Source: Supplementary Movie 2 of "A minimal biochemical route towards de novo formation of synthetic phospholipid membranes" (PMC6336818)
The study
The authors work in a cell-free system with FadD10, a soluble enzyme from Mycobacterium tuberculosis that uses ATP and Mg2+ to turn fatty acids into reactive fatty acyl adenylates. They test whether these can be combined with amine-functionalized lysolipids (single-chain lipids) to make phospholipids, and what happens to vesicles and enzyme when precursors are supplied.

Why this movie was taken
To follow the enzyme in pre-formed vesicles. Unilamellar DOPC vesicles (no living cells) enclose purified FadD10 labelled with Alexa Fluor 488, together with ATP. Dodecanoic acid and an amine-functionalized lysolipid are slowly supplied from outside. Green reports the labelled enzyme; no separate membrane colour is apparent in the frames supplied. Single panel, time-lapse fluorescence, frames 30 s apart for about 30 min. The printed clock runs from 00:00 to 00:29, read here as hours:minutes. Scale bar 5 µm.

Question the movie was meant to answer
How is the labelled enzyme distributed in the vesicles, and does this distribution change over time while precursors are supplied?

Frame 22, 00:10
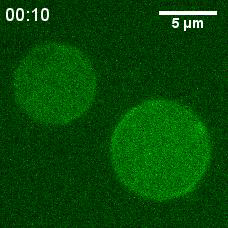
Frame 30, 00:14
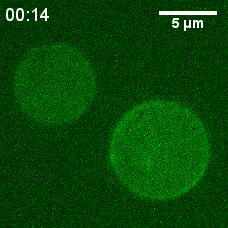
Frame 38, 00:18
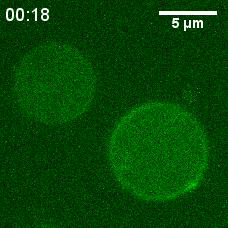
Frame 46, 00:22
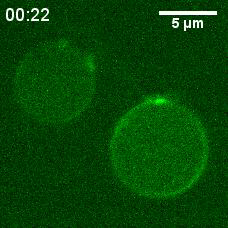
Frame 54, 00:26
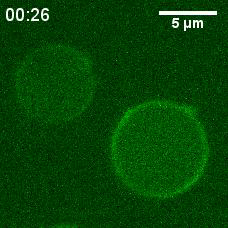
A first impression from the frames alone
A repeatedly enzyme-rich site at the top coincides with material projecting outward, including a curved strand. Seen: a bright flattened patch sits at the top at 00:16 (frame 34) with faint material above it, and again at 00:17 (frame 36). A faint detached-looking blob lies above and to the side at 00:18 (frame 38). A curved strand about 3 µm long rises from near a top patch at 00:21 (frame 43), and a patch is back at the top at 00:22 (frame 46). The vesicle hardly moves during this time. Inference: one long-lived outward tubule or bud may be rooted here, entering and leaving focus, with the patch as its base. Known: lysolipid added to the outer leaflet favours outward curvature. If so, new lipid may be stored in a protrusion well before any growth in diameter, and enzyme may coat or fill it. The frames between do not show a continuous strand, so chance encounters with drifting material remain possible.

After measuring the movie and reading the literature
Enzyme-bright patches with faint outward strands on vesicles
In one movie of lipid-fed artificial vesicles, six bright enzyme patches appear at the top of the larger vesicle within six and a half minutes and four of them have faint material reaching outward, which may be a wobbling membrane tube or bud, although no membrane dye was used to test this.

Three things come first because they could not be tested. There is no membrane dye, no z-stack and no movie with one precursor left out. Whether the strands are membrane, what causes them and whether new lipid enters them are therefore open.

What is seen is real. In this one movie the larger vesicle changes from a filled disc to a ring, and in 6 of the 13 frames from 34 to 46 a strong enzyme patch lies at its top, within 26° of the others, while the vesicle hardly moves. In 4 of those 6 frames faint material reaches at least 1.6 µm outward from beside the patch. In one, frame 43, it is a continuous curved strand about 2.9 µm long. A search with no preferred place ranks frames 43 and 34 at the top first and second of 6,418 paths.

Over the whole movie, 11 of 16 outside signals on this vesicle lie over a rim patch, where fewer than two would by chance. Blur does not explain the clearest cases, since equally bright patches elsewhere give much less outside signal. Attached, flexible outgrowths are the best reading, at about 55%.

Several measurements go against the first reader's stronger reading. The top is without a patch in 7 of 13 frames. Seven of 18 strong patches have no outside signal, and 5 of 16 outside signals have no patch, including the blob in frame 38. Patches begin by minute three, roam the rim and occur on the smaller vesicle. The top cluster is only modestly unlikely (p about 0.04 after scanning), and across the movie the angles are not clustered. One long-lived structure at the top is thus possible (about 25%) but not shown. Storage of new lipid is less likely still (about 10%): both vesicles shrink about 1.5% in apparent radius, which focus drift or lipid loss would also give.

Drifting fluorescent bodies are present and remain a rival. So do preparation remnants or a tether from the vesicles' initial contact, since the no-precursor panel shows just two vesicles at two times.

The paper reports the shift of enzyme to the membrane and, in other vesicles, outgrowths over hours. It does not mention these patches or strands in what I read. Outward budding under external lysolipid is known. What is left as new is a coincidence of enzyme-bright patches and outward material in one movie. A membrane dye imaged with the enzyme in fast z-stacks, with each precursor alone, would decide.

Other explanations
1. Drifting enzyme-bearing debris or small vesicles touching and leaving, about 20%. For: a bright small vesicle at frame 41, bodies at the bottom edge in 36-38, 40, 47-48, 50, 53-54, and the detached blob at 38. Against: outside signal concentrated by the edge and over patches; frame 43 strand meets its patch. Near-edge counts include rim blur, not removed.
2. Emulsion-preparation lipid remnants, or a tether left when the touching vesicles parted (frames 4-5), about 15%. For: strong patches by frame 7, vesicles start in contact. Against: the frame 43 strand does not point at the neighbour; no patches in the no-precursor panel S12e, but that is 2 vesicles at 2 times, too few to exclude it.
3. Enzyme clusters or lipid domains on a membrane without protrusion, about 7%. Fits the 7 of 18 patches without outside signal; not the strand.
4. Local leakage of enzyme, about 2%. For: enzyme leaks with lysolipid alone (S12d) and lumen signal falls from 97 to 24 units here (bleaching not separated). Against: free protein should diffuse away too fast to be seen as a curved line (inference).
5. Noise or compression, under 1% for patches and the frame 43 strand. Global brightness jumps at frames 8-14 precede the window.
Radius loss could be area moved into tubes, focus drift, solubilisation or the filled-to-ring change; it is equal in both vesicles and decides nothing.

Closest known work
Nearest opened: PMC10598287 (passages): lysolipid in the outer leaflet drives outward budding, and it says this was reported before for giant vesicles. Same: external lysolipid, outward response. Differs: unreactive lysoPC, mostly large rather than giant vesicles, no enzyme.
PMC6336818, the source (passages): tubular outgrowths during feeding, in multilamellar phospholipid 3 vesicles over hours, membrane dye.
PMC6336860 (passages): budding of giant vesicles during chemical phospholipid production; no enzyme patch in the passages read.
PMC9224789 (passages): review of giant-vesicle shape change and budding.
PMC4634128 (abstract only): encapsulated I-BAR protein sorted on nanotubes joined to giant vesicles.
Left as new: only the coincidence of FadD10-bright patches with outward material within 30 min, in 1 movie. My few searches found no report of it; that is weak evidence of absence.

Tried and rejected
First circle fit was unstable in early frames and replaced. A fixed site through the whole movie: rejected (p 0.16 and 0.99). Two of the first reader's supports failed: frame 36 has a patch without clear outside signal (3.5σ), and frame 38's blob has no patch under it. Frame 46 has a patch whose outside signal fades within about 6 px. My earlier statement that no patch is strong in three consecutive frames was wrong as worded: frames 7, 8 and 9 all have strong patches, at 278°, 242° and 8°. One roaming site versus several: not resolved. Growth in diameter: not seen. Whether patches are enzyme-enriched or simply more membrane per pixel: not testable without a dye.

